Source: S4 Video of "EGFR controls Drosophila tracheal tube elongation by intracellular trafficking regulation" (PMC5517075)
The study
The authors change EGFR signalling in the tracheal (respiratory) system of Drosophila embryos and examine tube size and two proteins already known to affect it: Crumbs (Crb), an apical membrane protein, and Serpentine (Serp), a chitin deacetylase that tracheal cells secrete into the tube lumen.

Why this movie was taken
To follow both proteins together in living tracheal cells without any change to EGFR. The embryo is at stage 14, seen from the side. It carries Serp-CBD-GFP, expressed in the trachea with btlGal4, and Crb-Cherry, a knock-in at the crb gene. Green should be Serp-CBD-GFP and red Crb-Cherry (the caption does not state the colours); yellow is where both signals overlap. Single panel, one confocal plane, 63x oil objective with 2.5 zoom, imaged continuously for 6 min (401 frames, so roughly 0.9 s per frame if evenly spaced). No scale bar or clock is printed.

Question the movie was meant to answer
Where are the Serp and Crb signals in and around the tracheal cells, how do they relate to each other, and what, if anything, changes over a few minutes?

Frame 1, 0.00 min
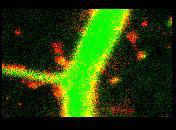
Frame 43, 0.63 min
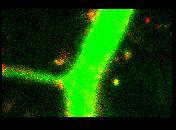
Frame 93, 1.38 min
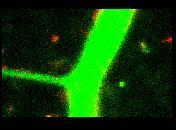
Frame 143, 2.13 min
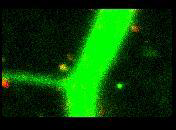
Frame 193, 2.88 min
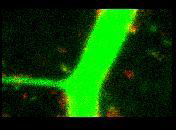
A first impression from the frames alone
Apical Crb and intracellular Crb bodies decline at very different rates under the same scan. Seen: the apical Crb outline falls to about half by 0.63 min and is nearly absent at 3.42 and 5.66 min with sharp lumen edges. A Crb-rich body enters by 3.63 min and stays clearly Crb-bright until about 5.50 min, almost two minutes of continuous imaging. Established: in one-photon scanning the time-averaged light dose is similar at nearby depths, so hidden planes should be only partly protected from bleaching. Inference: uniform bleaching alone is an incomplete account. Possible additions are net Crb uptake from the apical surface, supply of unbleached Crb from outside the field, or different bleaching or concentration of Crb-Cherry in compartments. The earlier notes preferred bleaching, and it remains the leading single explanation, since another continuous movie of these proteins shows a similar loss. Light-induced Crb internalisation would also fit both movies.

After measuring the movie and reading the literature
Crumbs label fades mostly by bleaching and refocusing
In this fly airway movie the Crumbs label fades from the tube wall while one internal spot stays bright later, but that spot arrived with a focus change and 5 of 6 spots followed from the start faded as fast as the wall, so dye bleaching plus refocusing is the likeliest, though untested, cause.

The tests that would settle the cause, fixed samples bleached alike, laser-dose series, z-stacks and photoconversion, cannot be run on this movie. One further comparison, in S2, came out against my reading. What follows is therefore a best account, not a proof.

Crumbs (Crb) sits on the apical membrane lining the airway and cycles through endosomes. The first reader saw the apical Crb-Cherry outline nearly vanish while one Crb-rich body stayed bright, and doubted that uniform bleaching is the whole account.

The raw facts hold. The outline falls from 186 to 75 grey levels in 0.6 min and to about 20 by 5.6 min with a sharp lumen edge. One body tracked from 3.63 to about 5.55 min loses about 15% of its integrated envelope without clipping, and its red/green ratio is flat.

The comparison mixes planes and times. The body appears over frames 240-244 as the branch blurs and other bodies appear: a new plane came in. In the first plane, 5 of 6 early bodies lose red at least as steeply as the outline, and 6 of 6 lose red relative to green, which defocus would not produce. In S3, 6 of 7 early bodies match or exceed the outline. The S4 outline also reads about 60 before and after the first blurred interval at matched lumen area, then falls to 29 in about 0.55 min of focused imaging. That is one event and did not recur after the second, unmatched interval. Together this suggests that loss is greatest in the scanned plane. Non-linear confocal bleaching makes that credible.

Against this: 0 of 3 late S4 bodies fade at the rate of the preceding sharp outline, their red/green ratios hardly fall in two of three, and in S2 only 3 of 16 bodies fade as steeply as the outline. S2 has a weak outline and a fixed, hand-drawn region, and incoming bodies and partial focus complicate late S4, but I cannot dismiss a slower-fading or refilled set of endosomes. Selective sorting of Crb could also lower red in single vesicles.

Thus uniform bleaching alone is indeed incomplete, but the missing part is most simply depth and refocusing, with supply or compartment differences possible. Nothing shows apical Crb entering a body, and the brightest-body average falls rather than rises.

The source passages and figures I saw (Figs 4-7, S6, S7) do not discuss bleaching or compare these rates; Fig 6D reads one fading endosome as degradation. I score this as mainly an imaging artefact with a small unresolved remainder.

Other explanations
(a) Net light-induced uptake of apical Crb into bodies, about 3%. For: Rab5-dependent Crb uptake exists here (Fig 4L-M). Against: early S4 and S3 bodies lose red with the outline; the late body enters by focus shift; top-5 body average falls 184 to about 65. Apical-to-body transfer was not traced.
(b) Supply of unbleached Crb from other planes, unscanned cytoplasm or outside the field, about 40% that it adds measurably. For: bodies enter and leave; slower population averages in S2 and S4. Against: source not traced.
(c) Slower Cherry bleaching in some endosomes, or a large stable Crb load, about 15%. For: flat red/green ratio of the late body; 13 of 16 S2 bodies slower than outline. Against: 5 of 6 early S4 and 6 of 7 early S3 bodies.
(d) Focus alone, about 5%. For: explains dips and rebounds. Against: outline falls 60 to 29 at constant lumen area and slope; red falls relative to green in 6 of 6 early bodies.
(e) Selective removal of Crb from endosomes by sorting or degradation, about 10% that it contributes to body fading. For: red falls while green holds, and the authors describe Crb sorting. Against: the outline fades together with them.
(f) Reversible mCherry dark states, under 5%: reported recovery about 1 ms.
(g) Clipping or duplicate frames: not found. Display or gain steps: not excluded.
Percentages overlap, as contributors can act together.

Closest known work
Nearest for the phenomenon, PMC10918099 (opened, passages): fluorescent-protein bleaching under single-beam confocal scanning can depend non-linearly on peak intensity. Same: continuous single-beam scanning. Differs: green proteins, HeLa nuclei, no tissue depth or compartments.
PMC13034455 (opened, passages): bleaching of mCherry-type proteins is biexponential and stronger at higher intensity; yeast, not endosomes.
Nearest for the biology, PMC5517075 (source, passages): Crb uptake, sorting and recycling in the same movies; no apical-versus-body fading comparison.
PMC6283610 (opened, passages): Crb-GFP FRAP in trachea, recovery apparently not by lateral diffusion, many recordings lost to tissue movement; junctions at stage 15-16, no endosome comparison.
PMC4728308 (abstract only): Rac1 and Rab5-dependent Crb endocytosis.
Left as new: only the unexplained slow fading of one late S4 body and of most S2 bodies, which is not established as biology.

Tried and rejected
Saturation as the cause of the body's constancy: rejected. Duplicate frames: none. Focus alone: rejected for f190-240. 'All bodies resist fading': rejected in early S4 and S3. 'Bodies always fade with the outline': also rejected, by S2 and by late S4. A looser first count (6 of 7 early S4 tracks, not background-subtracted) is replaced by 5 of 6. An automatic follower wandered or swapped objects on two of six seeds (B, C); not used. S2 tracks of a check included tube outline; a check masks it. Brightest-body averages are biased up by incoming bodies; tracks chosen as bright at the start are biased towards fading.

